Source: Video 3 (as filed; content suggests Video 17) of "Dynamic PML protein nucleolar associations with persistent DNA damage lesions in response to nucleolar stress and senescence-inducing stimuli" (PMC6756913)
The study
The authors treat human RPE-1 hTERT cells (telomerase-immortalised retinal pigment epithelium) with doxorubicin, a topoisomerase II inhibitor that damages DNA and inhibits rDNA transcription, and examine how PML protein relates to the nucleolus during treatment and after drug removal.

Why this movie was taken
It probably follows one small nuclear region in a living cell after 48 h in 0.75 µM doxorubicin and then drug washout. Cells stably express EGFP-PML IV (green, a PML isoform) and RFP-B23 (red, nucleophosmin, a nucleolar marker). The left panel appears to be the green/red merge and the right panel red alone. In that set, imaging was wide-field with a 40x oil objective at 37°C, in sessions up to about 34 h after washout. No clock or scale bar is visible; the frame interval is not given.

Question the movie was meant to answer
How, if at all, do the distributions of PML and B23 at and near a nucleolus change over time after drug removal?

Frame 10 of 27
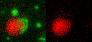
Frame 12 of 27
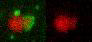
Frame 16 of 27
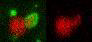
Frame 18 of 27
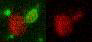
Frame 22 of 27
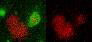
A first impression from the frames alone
The free PML body and the bud move apart as the bud detaches, as if the surroundings were stretching. Frames: the distance between the free PML body and the bud roughly doubles by eye from frames 10-12 to frame 22, then stops growing. The parent nucleolus elongates and bends in the same period. The free body is not visibly attached to the nucleolus, so a shell pulling only on its own bud would not obviously move it. Another free body also leaves the view on the bud's side around frames 10-12. Inference: chromatin flow, nuclear flattening or local strain may help draw the bud off, with PML holding on to material that is moved apart by its surroundings.

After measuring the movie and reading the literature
Bud and nearby PML spot drift apart
In one cell, the distance between a PML-coated bud leaving a nucleolus and a nearby loose PML spot doubles, but most of this is the bud's departure plus the spot moving round and away, and nothing here shows that stretching surroundings pulled the bud off.

The tests that would settle the cause cannot be run: there is no chromatin or nuclear-edge label, no depth, and no second detachment movie. Everything below is one event in one cell.

After doxorubicin is removed, PML on a nucleolus can wrap part of it and carry that part off as a separate body, the PML-NDS. This movie matches Supplementary Figure 7C. The first reader saw a loose PML body and the bud move apart. That is real: 14.8 px in frames 10-12, 31.0 in 20-23, then about 30.

The distance depends on how far the bud is from the nucleolus, how far the loose body is, and the angle between them. All changed; each alone gives only 18.6-20.9 px. The loose body ended about as far from the nucleolus as it began. It had already swung about 40 degrees before the bud existed, and its gap to another body shrank to 0.64 in four frames. Gaps here change this much without a bud leaving.

Other evidence against pulling by stretched surroundings: in frames 10-16 the bud crossed towards a body beyond it while the outer gap barely grew; the bud began to leave before the left and right bodies separated; bud and right-hand body stayed close (5.7 to 7.1 px horizontally, frames 16-22); and the nucleolus elongated nearly at right angles to the bud's path. In Figure 5A, the paper's other genesis series, a bud forms while its neighbours stay roughly in place by eye, though that bud remains against its nucleolus.

Evidence the other way: in frames 16-22 left and right bodies separate by 1.3 to 1.5-fold and stay so, just when the bud moves away fastest. The loose body's distance from the nucleolus also rose, from its dip, by more than 95 percent of pairs in a green-only nucleus, whose scale and interval are unmatched. Only four hand-linked objects report the divergence, two at the frame edge. Lasting tilt could give the same picture.

The paper tracks no neighbours in what I looked at, but lists perinucleolar chromatin movement and does not exclude external forces. The figure's last merge panel shows the bud apparently touching the nucleolus again. That nuclear particles move with local chromatin is known. What is left as new is one distance measurement.

Verdict: observation confirmed; cause undecided; bud departure plus ordinary movement of the loose body favoured.

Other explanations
1. Local strain or chromatin flow helps draw the bud off, about 0.12. FOR: D-E and F-E divergence in frames 16-22 coincides with the fastest bud exit. AGAINST: B-E hardly changes (5.7 to 7.1 px); bud exit began earlier; parent elongates across the exit path; gaps changed as much before the bud (0.64-fold); only four hand-linked objects, two of them at the edge; Fig 5A shows genesis without it.
2. Whole-nucleus tilt, flattening or turning, about 0.15. FOR: nucleolar area rises and peak falls at similar total red, reversing at frame 24; s015 nucleus turns and reshapes greatly. AGAINST: F-B, F-E and D-E do not reverse with it, so transient flattening alone fails. Permanent tilt is not excluded without z.
3. Crop or tracking artefact, about 0.05. Uniform crop shift cannot change distances; F is partly clipped at the left edge in frames 21-24 and 27, a bias I infer at 1-2 px, against a 15 px change.

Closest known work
Nearest: PMC6756913 (source, opened): same event and, in general terms, the same mechanical hypothesis. Left as new: only the neighbour-distance measurement in one cell.
PMC11466457 (opened at search terms): funnel becomes PML-NDS when RNAPI resumes, with rDNA and break markers; no neighbour or force test in the passages read.
PMC535927 (opened at search terms): nuclear particles move with local chromatin reorganisation, after correcting for cell movement; cites energy-dependent PML body movement. No nucleolar bud.
PMC6879204 (opened at search terms): nucleolar pairs move in a correlated or independent way; cites coherent chromatin motion over 3-5 µm. Concerns fusion, not detachment.
PMC8613291 and PMC8981897 (abstracts only): chromatin slows nucleolar coalescence; adhesion remodels nucleoli through chromatin mechanics.

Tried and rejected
Cannot be run here: full-field tracks, chromatin or nuclear outline strain, z tilt, actin/lamin/LINC disruption. Came out against the strain reading: exit-axis test, order of events, pre-bud null and bud-E gap, Fig 5A. Came out against my reading: D-E and F-E divergence, steep N-B rise in the same frames, and F-N beyond the s015 range. First s015 tracker gave 2 pair-windows and was dropped; rotation-aware relinking gave 125 windows from 48 pairs over 12 frames, 5th-95th percentile 0.68-1.28, 0.8% at or above 1.5, with linking that favours smooth tracks. Automatic bud positions in frames 1-3 caught other bodies and were dropped. Flattening as sole cause, gross defocus of F, and uniform expansion were rejected.

